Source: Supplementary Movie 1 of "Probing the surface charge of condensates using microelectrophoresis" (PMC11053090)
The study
The authors place droplets of coacervates and other in vitro condensate models in a microchannel with an electrode at each end, film them by light microscopy, and track single droplets to study their surface charge. There are no cells.

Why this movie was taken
It is part of the first description of the method. The droplets are K10/D10 coacervates, made from 10-mer poly-L-lysine and 10-mer poly-L-aspartic acid (5 mM of each, as monomer) in 50 mM Tris, pH 7.4. They were left for 1 h to coalesce and settle on a surface coated with a PEG-grafted polymer against wetting. The field is 3.84 V/cm; according to the methods the cathode is at the top of the view. Single brightfield panel, 40x objective, no fluorescent marker. The printed clock runs from 00:00 to 09:54 "sec", read here as seconds and hundredths (about 0.1 s per frame, 100 frames), though the format is not explained. It is not stated whether the field is already on in the first frame. Scale bar 25 µm.

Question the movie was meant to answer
How do the droplets behave in the electric field, and does this differ between droplets?

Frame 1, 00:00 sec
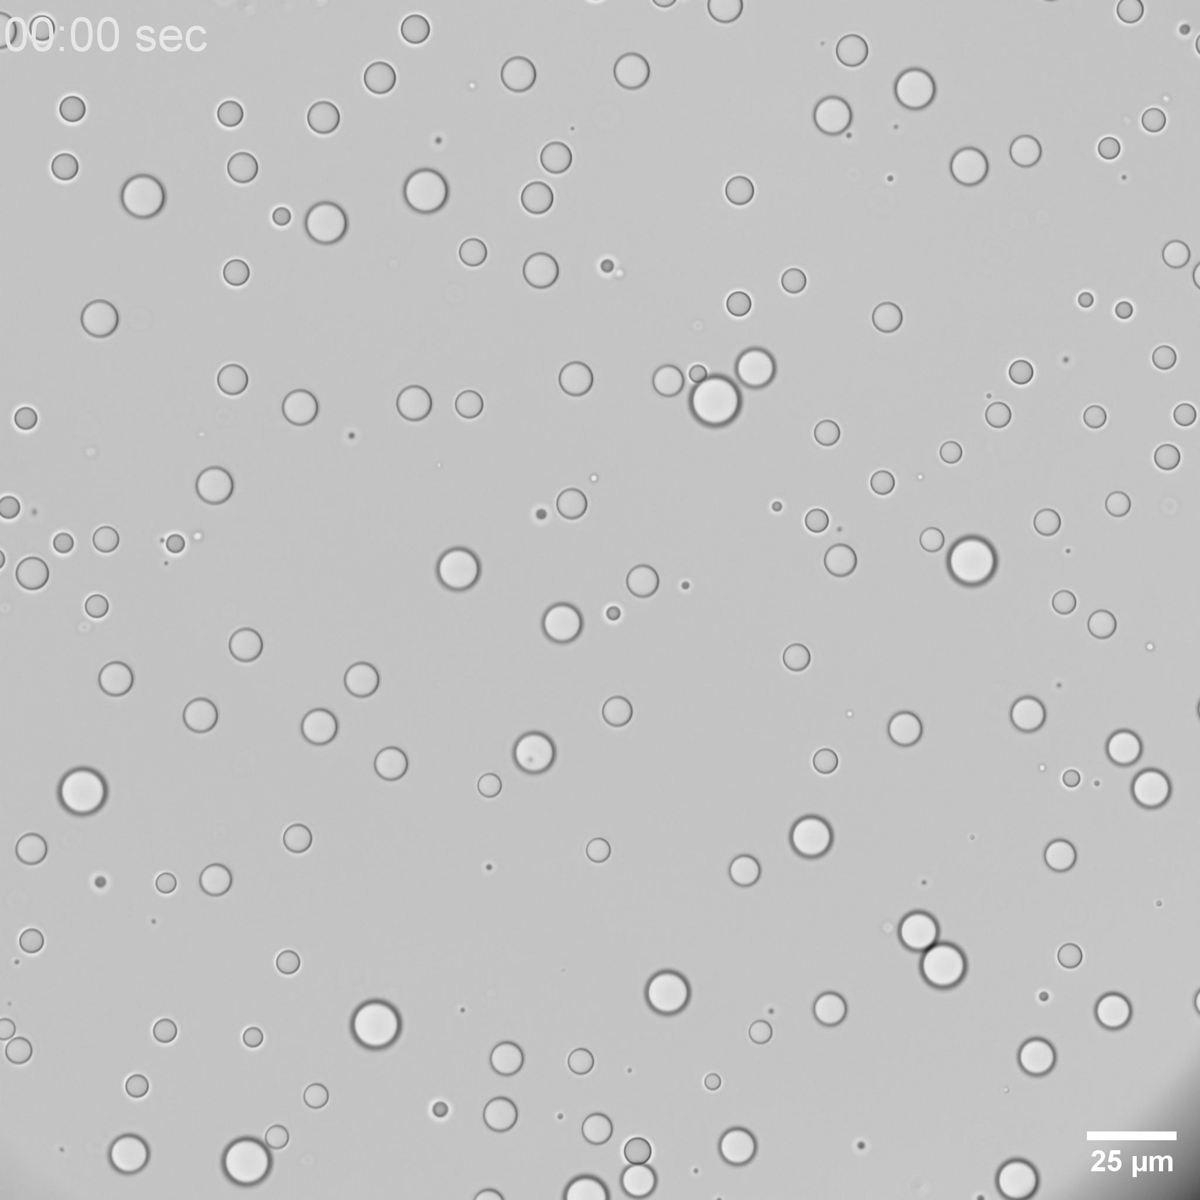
The droplets are complex coacervates: K10, a polycation, and D10, a polyanion, attract each other and release counterions, separating into a peptide-rich liquid within a dilute phase. The two are mixed at equal monomer concentration, so the bulk charge should nearly balance, but the interface can still carry a small excess of one peptide or bound ions, screened by a cloud of counterions. A field pulls on that charged interface against viscous drag, so drift toward the cathode, at the top, would suggest net positive surface charge, and drift toward the anode net negative. Flow of the buffer along charged walls, and drag near the floor, could add to or oppose that motion.

The population now looks well dispersed and liquid-like, its contrast coming from refractive index. Droplets range from specks to about 13 µm across and have round outlines, as surface tension dictates. The lack of flattened or spread patches fits a PEG coating that resists wetting, though a top view cannot show contact angle. A few neighbours touch or overlap in projection without having merged; they may lie at different heights, or a thin buffer film or surface repulsion may be delaying fusion. A single frame cannot show whether anything is moving or the field is on.

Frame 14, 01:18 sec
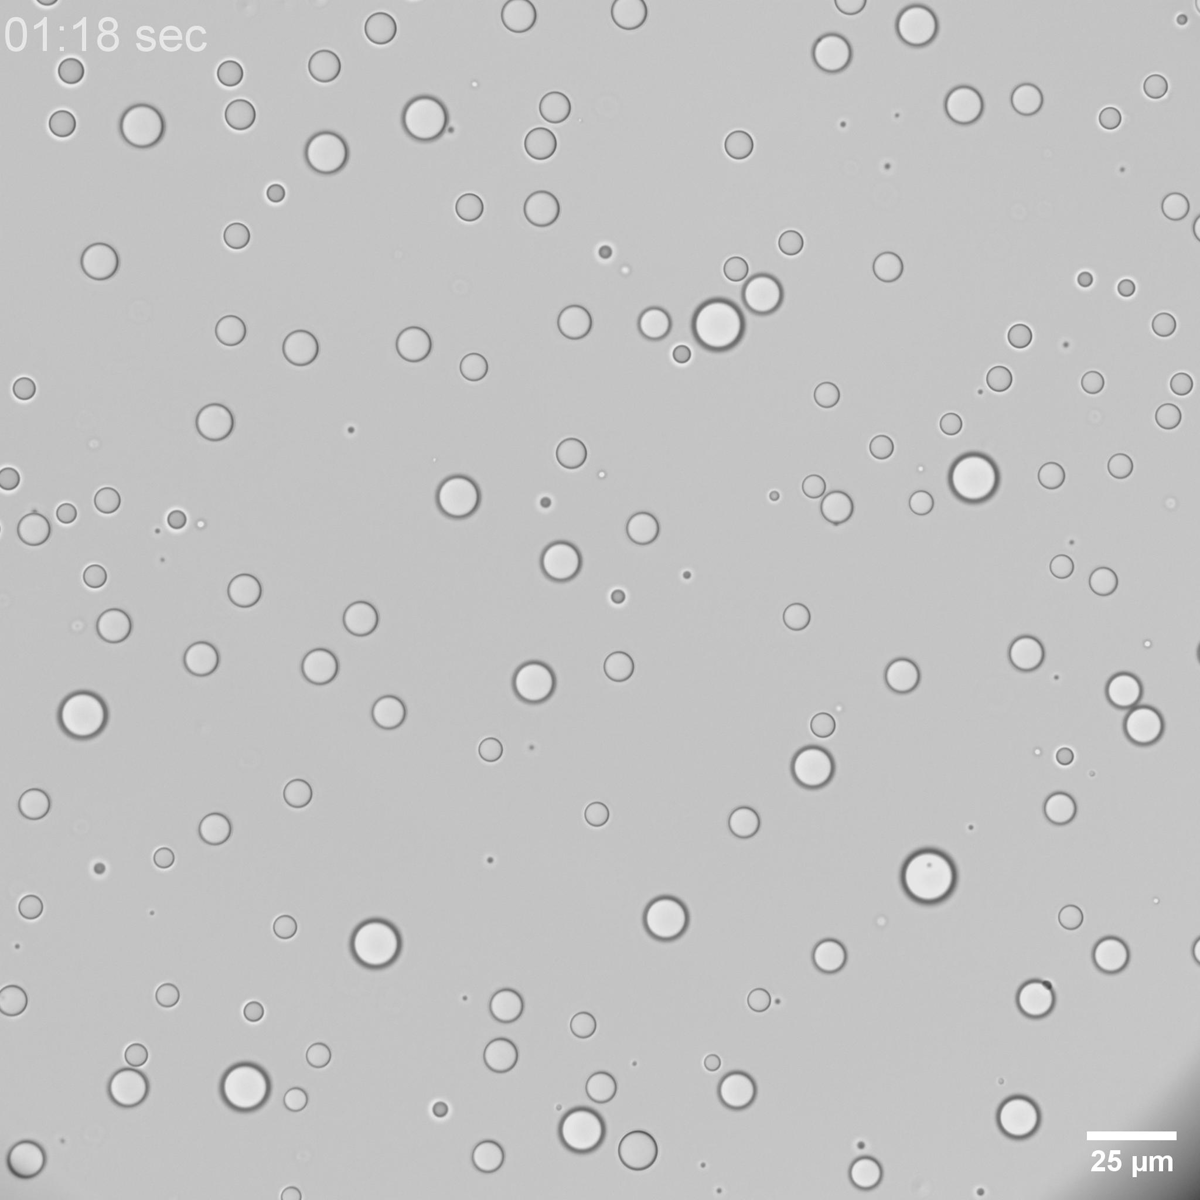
The droplets migrate electrophoretically toward the cathode, consistent with a net positive surface charge. Their pace is nearly steady from the first frames, so the field was probably already on. The clock rolls over at 60, making this interval 1.3 s, which the Brownian jitter of the specks supports. Migration depends strongly on size: the largest droplets cover about 22 µm (roughly 17 µm/s), droplets about 7 µm across about 11 µm, and specks only 2–4 µm. A uniform buffer flow would carry all sizes equally, and thin-double-layer theory for rigid spheres of equal zeta potential also predicts equal speeds. A fluid interface may matter, but its effect depends on how the charge is held: theory makes conducting drops faster than solid ones, and drops with adsorbed ions slower (PMC12734462). Height in the channel and floor drag may contribute.

Unequal speeds also drive encounters. A large droplet overtakes a small neighbour, which shifts aside without fusing. The touching pair noted earlier stays distinct until 01:06, then is one round droplet by 01:12, its size matching the combined volume: slow film drainage, then rapid relaxation by surface tension. Near the anode-side edge, a mobile droplet runs into a smaller one that is already stationary, and they fuse by 00:12. The product settles at the stationary partner's site and stays there, so it is probably pinned to the floor and the coating does not prevent all adhesion.

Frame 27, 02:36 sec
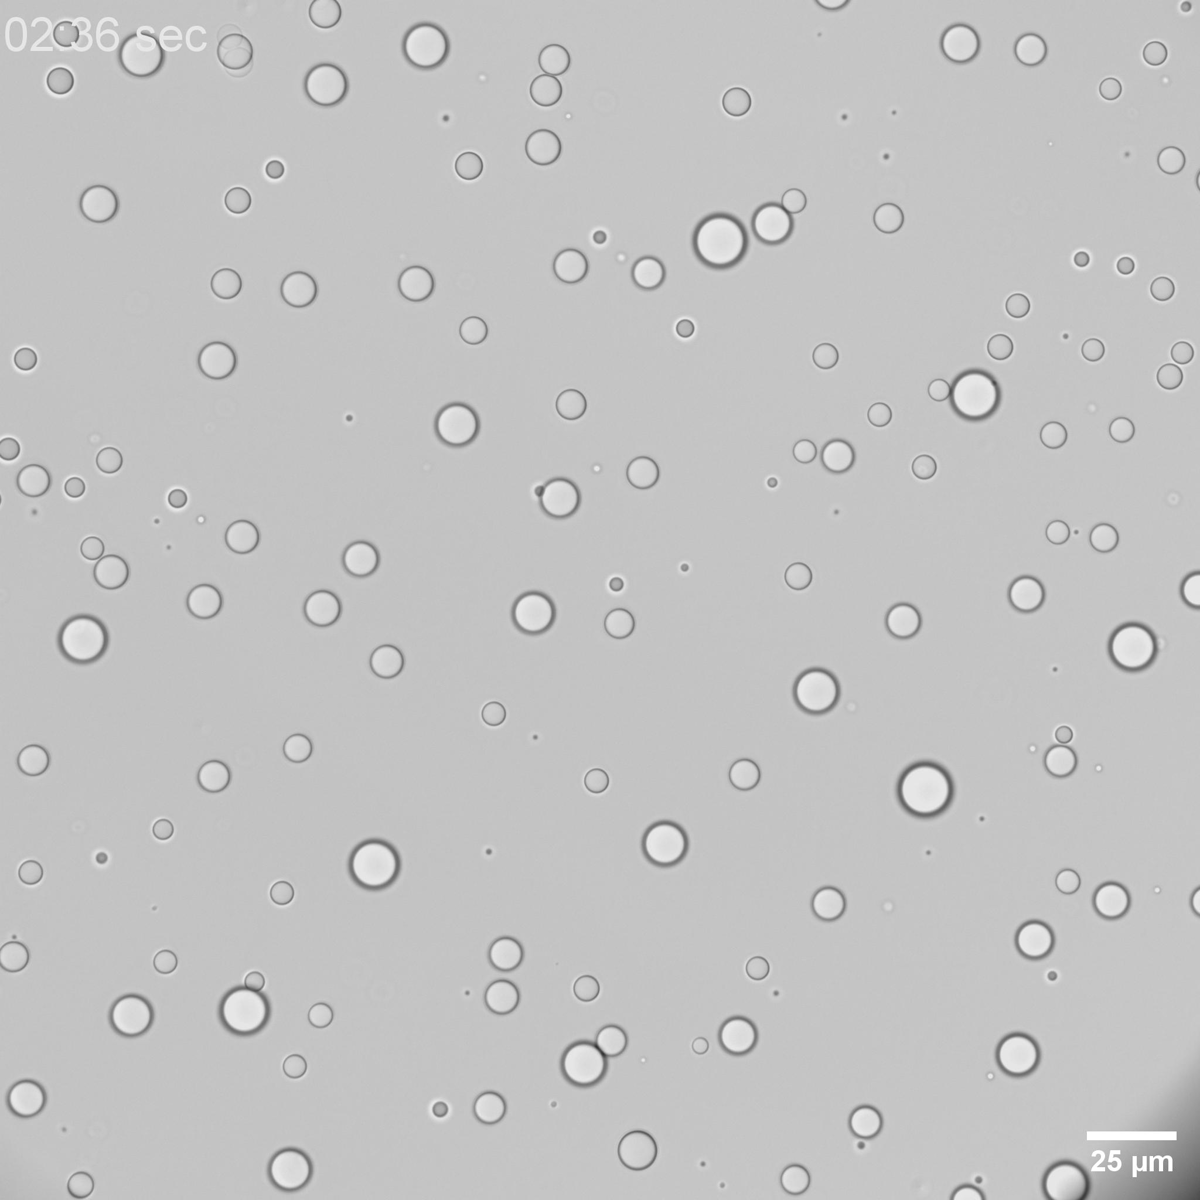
The droplets keep migrating toward the cathode at a steady, size-dependent pace: over 1.3 s the largest cover 21–24 µm (about 16–19 µm/s), those about 7 µm across about 11 µm, and specks 2–3 µm. The pinned droplet has not moved.

Fast droplets catching slow ones now drive coalescence. Three large droplets each close on a smaller one almost straight ahead and absorb it, by 01:42, 02:00 and 02:18. The touching pair near one side becomes a single droplet, about 13 µm across, by 02:06, conserving volume. Near the cathode-side edge, two faint outlines flank a new droplet, probably fusion caught within one exposure.

Contact does not guarantee fusion: other pairs touch yet stay distinct, probably while buffer drains between them. A speck seen through the largest droplet emerges intact behind it, so the two probably lie at different heights, and height remains a possible contributor to the speed differences.

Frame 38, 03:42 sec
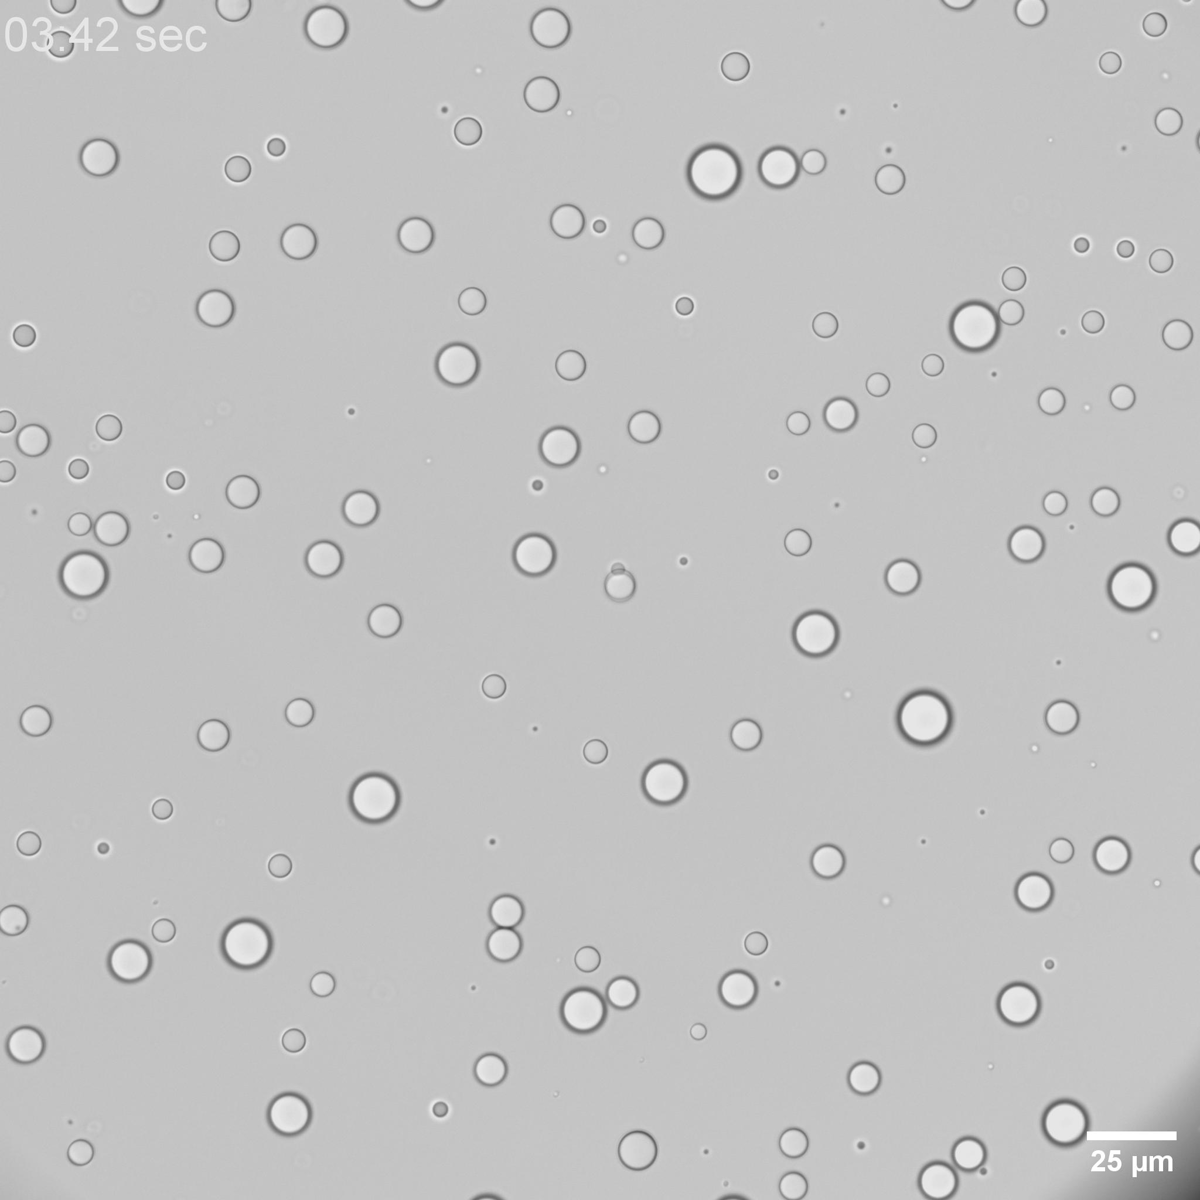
The droplets keep drifting toward the cathode at an unchanged, size-graded pace, so neither their mobility nor the field has visibly altered. Over this 1.1 s the largest cover 19–20 µm (17–18 µm/s), those about 7 µm across about 9 µm, and specks about 2 µm. The pinned droplet still does not move.

Differential migration keeps producing two outcomes. Some pairs coalesce: a touching pair near the cathode side is one round droplet by 02:48, a small droplet joins the larger one behind it by 03:00, and another pair merges by 03:30. The products roughly conserve volume and are already round, so relaxation probably takes about a frame or less.

Elsewhere, fast droplets push slower ones sideways and pass them unfused, presumably because a draining buffer film outlasts the encounter. Such deflections suggest that these neighbours overlap in height yet move at different speeds, making height alone a weaker explanation, though floor drag may still contribute.

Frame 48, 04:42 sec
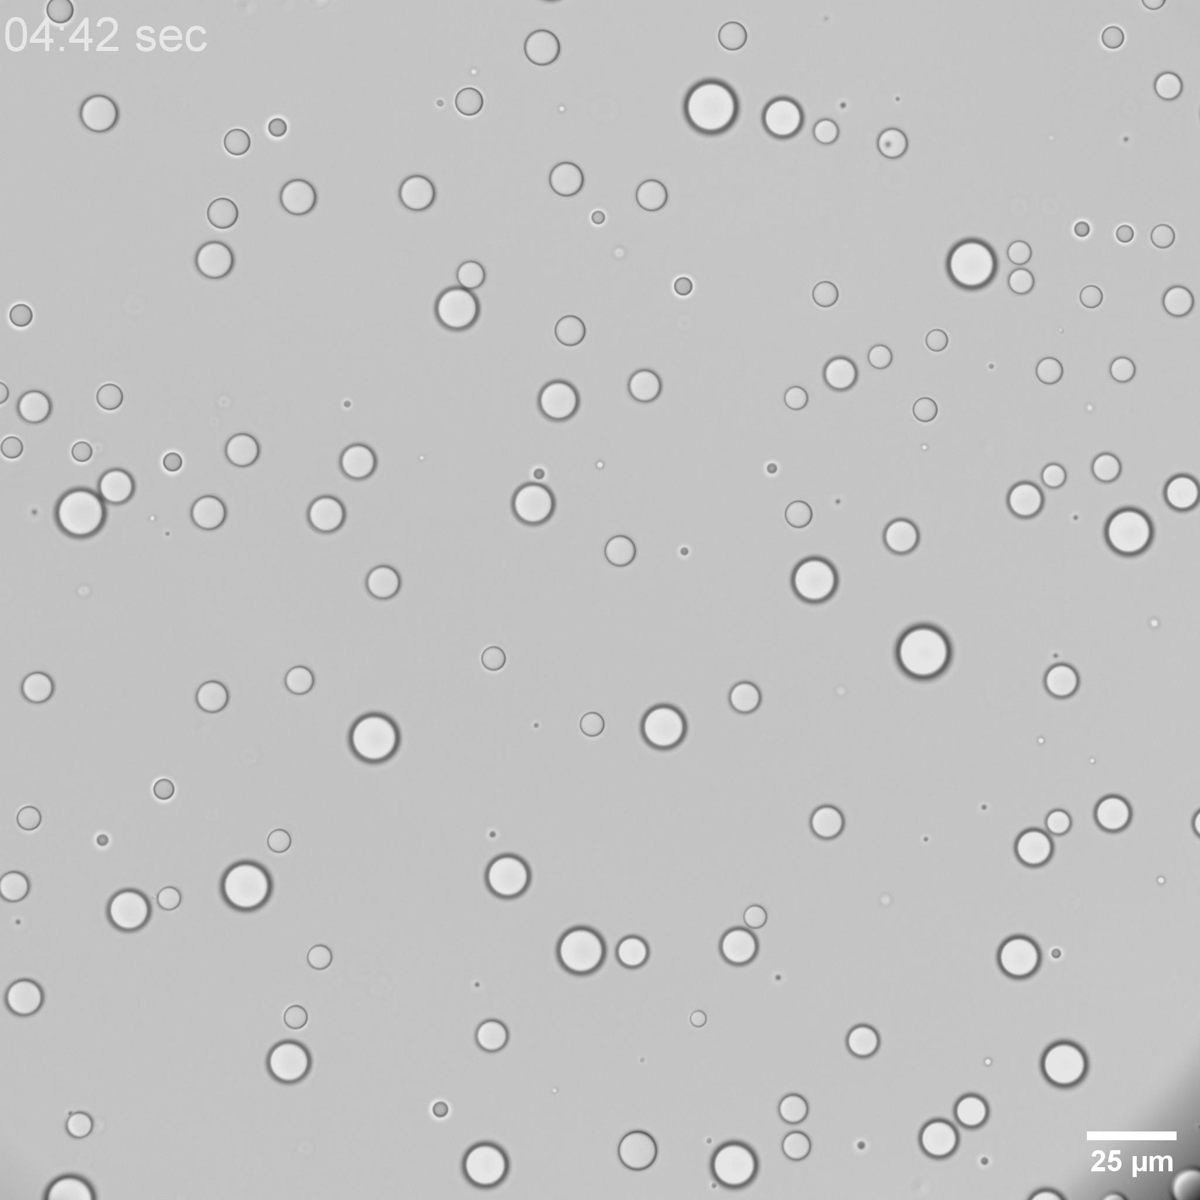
The droplets keep migrating toward the cathode with the same size grading. Over 1.0 s the largest advance about 17–19 µm, those about 7 µm across about 8 µm, and specks about 2 µm, so neither field nor mobility has visibly changed.

One fusion serves as an internal test. A touching pair, each about 9.5 µm wide, becomes one 12 µm droplet by 03:48, conserving volume, then moves at about 15 µm/s. Unfused droplets of the parents' size make only about 10–12 µm/s, while others of the product's size make about 15–16. Mobility thus seems to follow size itself rather than droplet history, though a bigger droplet also has its centre farther from the floor.

Two large droplets appear to absorb smaller ones ahead, by 04:24 and 04:42. Other neighbours are pushed sideways or touch unfused, presumably still separated by buffer films. Besides the known pinned droplet, a smaller one of about 4 µm stays fixed while similar-sized droplets advance about 5 µm, suggesting local adhesion.

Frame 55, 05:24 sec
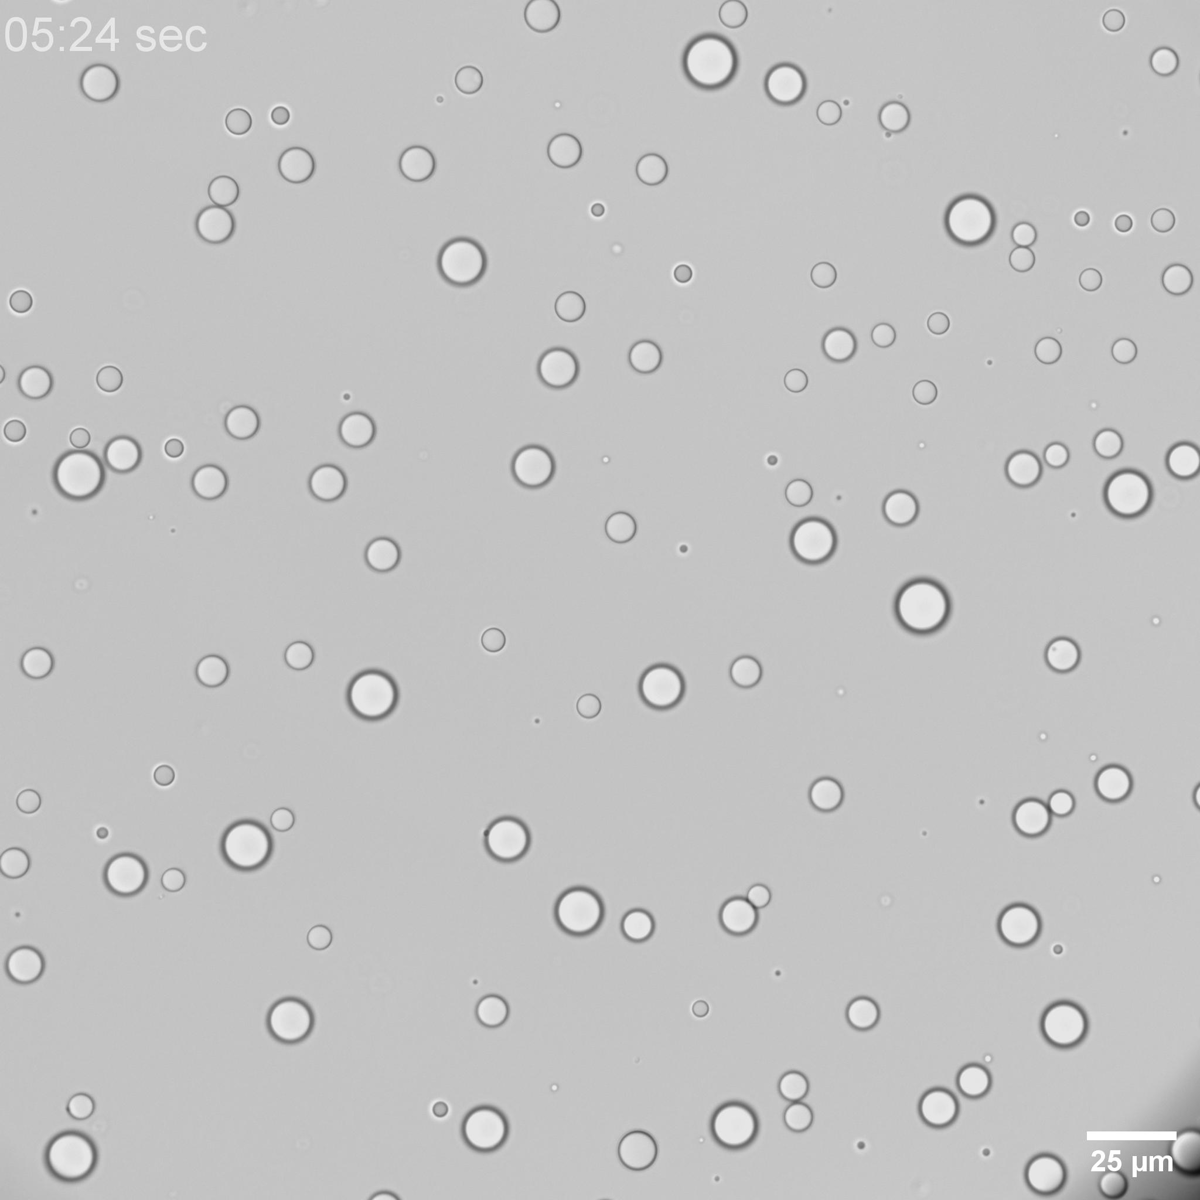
The droplets keep migrating toward the cathode with mobility still graded by size. Over 0.7 s the largest advance 12–13 µm (17–18 µm/s), those about 7 µm across about 5 µm, and specks about 1 µm, while both immobile droplets stay fixed.

A 12 µm droplet catches an 8 µm one ahead; they remain distinct at 04:54 but form one round, roughly 13 µm droplet by 05:00, conserving volume. Rounding within about 0.1 s implies a low ratio of viscosity to surface tension, roughly below 0.02 s/µm, so buffer-film drainage, rather than flow of the coacervate, probably delays fusion. A second large droplet has apparently absorbed the small one ahead of it by 05:24.

Other neighbours slide around each other or stay in contact unfused. A speck first seen through one droplet now emerges behind it, again indicating different heights. Another speck vanishes as a larger droplet reaches it, so absorption and concealment remain possible.

